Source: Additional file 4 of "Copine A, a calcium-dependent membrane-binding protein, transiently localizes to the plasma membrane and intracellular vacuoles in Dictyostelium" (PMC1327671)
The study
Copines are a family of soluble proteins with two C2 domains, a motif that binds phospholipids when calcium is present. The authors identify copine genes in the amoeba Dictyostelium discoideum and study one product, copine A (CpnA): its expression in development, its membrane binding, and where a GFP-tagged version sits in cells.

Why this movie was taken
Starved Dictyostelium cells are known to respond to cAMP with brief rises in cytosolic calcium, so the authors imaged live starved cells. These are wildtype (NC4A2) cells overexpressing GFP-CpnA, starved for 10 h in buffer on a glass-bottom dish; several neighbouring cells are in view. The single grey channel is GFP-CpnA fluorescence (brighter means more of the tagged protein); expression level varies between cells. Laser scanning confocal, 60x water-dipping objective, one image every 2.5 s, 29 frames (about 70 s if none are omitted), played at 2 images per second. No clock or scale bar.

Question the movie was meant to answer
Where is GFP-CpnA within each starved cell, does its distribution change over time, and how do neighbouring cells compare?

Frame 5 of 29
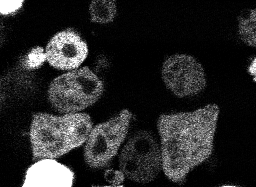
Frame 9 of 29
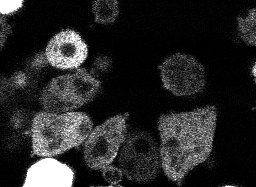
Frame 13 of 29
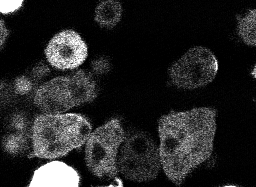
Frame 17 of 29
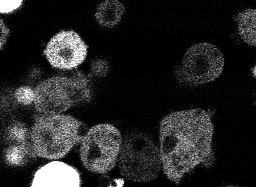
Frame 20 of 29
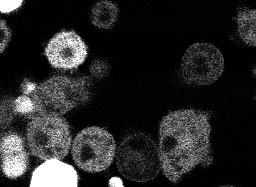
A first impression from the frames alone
Copine A marks one side, then the whole edge, then a lasting crescent on the opposite side as the cell bulges that way. Seen: GFP-CpnA forms a one-sided patch (frame 9), a rim with an interior patch (frame 10), then an opposite crescent (frames 11-14) on a smooth bulge, while a small projection trails near the first patch. Most rims in other cells fade in one or two frames, but this crescent lasts about 7.5-10 s and the cell has repolarised within 5 s. Known: C2 domains of this type bind acidic lipids when calcium is present. Inference: a global calcium pulse alone would not restrict the protein to one pole, so a local calcium source, a patch of PS or PI(4)P-rich membrane, or freshly exposed bleb membrane may retain it. The pulse could also help set polarity or trigger the bulge. This is one cell, and advance continues after the crescent fades.

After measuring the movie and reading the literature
Copine caps one amoeba's sudden bulge
In one rounding amoeba, a protein that sticks to membranes when calcium rises appeared first on one edge and then for about 10 seconds as a bright cap on a bulge that burst out on the roughly opposite side, but two comparable bulges in other cells had no such cap.

Copine A is cytosolic until calcium rises, then it binds membranes. In one isolated, weakly expressing cell in Movie 4, this binding is strikingly lopsided. What cannot be tested comes first: there is no calcium sensor, actin marker or membrane dye, so any cause is inference. The one available test, whether other fresh bulges carry a bright cap during binding, gave 1 of 3 and so speaks against a rule.

The edge is flat until frame 8. In frame 9 a lower-left patch reaches about twice the interior while interior signal falls. Frame 10 shows a thin rim and bright internal membranes by eye, but measurement does not confirm a whole-edge rim. Between frames 10 and 11 the right side jumps outward by about 10 pixels, a fifth of the cell's diameter, then stalls. Its cap carries a crescent of 2.1-2.7 times the interior through frame 14 (repeated). The observation is confirmed for this cell, apart from the frame-10 rim.

The bulge behaves like a bleb, and the authors say that some translocating cells blebbed from the laser. Binding begins before the bulge, so an uneven calcium episode coinciding with a bleb is the simplest account. Calcium is raised in expanding mammalian blebs, and Dictyostelium blebbing under load accompanies calcium influx; local calcium at the cap is possible but untested.

Evidence against a general link is strong for such a small sample. In Movie 2 a fresh bulge reads about 1.0 while the far edge reads 1.6-2.0, and in Movie 5 a fresh bulge reads 1.0-1.2 beside a visibly brighter old edge. Two Movie 5 cells hold one-sided label for several frames with no matching protrusion, so lasting lopsided binding is not exceptional. The test cell itself shows a second, nearly uniform rim in frame 23 with no bulge, which argues against the pulse triggering or steering protrusion. A PI(4,5)P2 patch is unlikely, since a marker of that lipid is missing from fresh Dictyostelium blebs. PS, PI(4)P, actin cortex and folded membrane remain open.

The source paper reports the transient binding, its 1-30 s range and the blebbing. Figure 4 shows an uneven rim beside a bulge without comment, and not this cell. What is left as new is a single cell whose label ends on a bulge cap. This is a real, modest case of known calcium-dependent binding. The decisive test is a calcium sensor plus membrane dye across many bulges.

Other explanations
1. Uneven binding is common and its match with this bulge is chance (about 45%). For: S5 bottom cell, lower-left 1.85 against 0.99, about 4 frames, little protrusion; S5 upper-right cell, long right/lower-right crescent with small blebs on its left; S2 frame 5 brightest away from its bulge. Against: here the crescent sits exactly on the cap and appears in the same frame interval.
2. PS/PI(4)P/PI(4,5)P2-rich patch (about 10%). For: CpnA binds these lipids. Against: a PI(4,5)P2 marker is absent from fresh Dictyostelium blebs. PS and PI(4)P untested.
3. CpnA on re-forming actin cortex (about 10%). For: CpnA binds actin filaments with calcium; peak is one frame after the jump. Untested: no actin channel.
4. Folded or edge-on membrane, focus or scanning artefact (about 10%). Single plane, no membrane dye, so not excluded. Against: smooth cap; label falls while shape barely changes (frames 13-15); asymmetry is left-right, not in scan order.
5. The pulse sets polarity or triggers the bulge (about 7%). For: frames 9-10 precede frame 11. Against: the same cell's frame-23 rim has no bulge; an S5 cell translocates while round; advance continues without a crescent.
Percentages overlap because several could act together.

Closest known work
Nearest: PMC1327671 (source, opened): same protein, cells and transient membrane binding, laser blebbing noted. Left as new: one cell whose label moves to the cap of a fresh bulge.
PMC6048903 (opened, searched passages): cAMP and ionophore move copines to the plasma membrane; CpnA binds PS, PI(4)P, PI(4,5)P2; no bleb or one-sided label in the passages found.
PMC6679068 (opened, searched passages): CpnA binds actin filaments with calcium; cpnA-null cells polarise poorly; no local imaging of a bulge in the passages found.
PMC7817837 (opened, searched passages): calcium raised in expanding blebs of DLD1 cells, including near the membrane. Same proposed cause; other organism and probe.
PMC7007555 (opened, searched passages): Dictyostelium blebbing under load with Piezo-dependent calcium influx; no copine.
PMC4552846 (opened, searched passages): PIP2 marker missing from fresh Dictyostelium blebs and gathers slowly.
PMC13083957 (abstract opening only): calcium and proteins compartmentalised in expanding blebs.

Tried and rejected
- Peak/interior ratio in small depth bins was too noisy (baseline maximum 2.6); its negative result for frames 9-10 is reported above.
- Frame 10 masking failed; a fixed threshold was used in a check.
- After frame 16 a dark centre and blurred rear distort sector ratios; of late rims only frame 23 was kept, since it is visible by eye.
- Tracking of the S5 bottom cell merged it with neighbours; rays from a fixed centre were used.
- Fixed-centre rays fail at several angles in S2 and S5 (missing values; S2 frame 9 stops at internal membranes); only angles reaching the outer edge are quoted. The S5 old-edge value in frame 12 could not be measured.
- The neighbouring oval cell was measured incompletely and judged by eye.
- Spliced or repeated frames excluded: frame differences steady at 13.2-15.2. Bleaching is slow in neighbours.
- S6, S7, S9 not opened (limit of five).

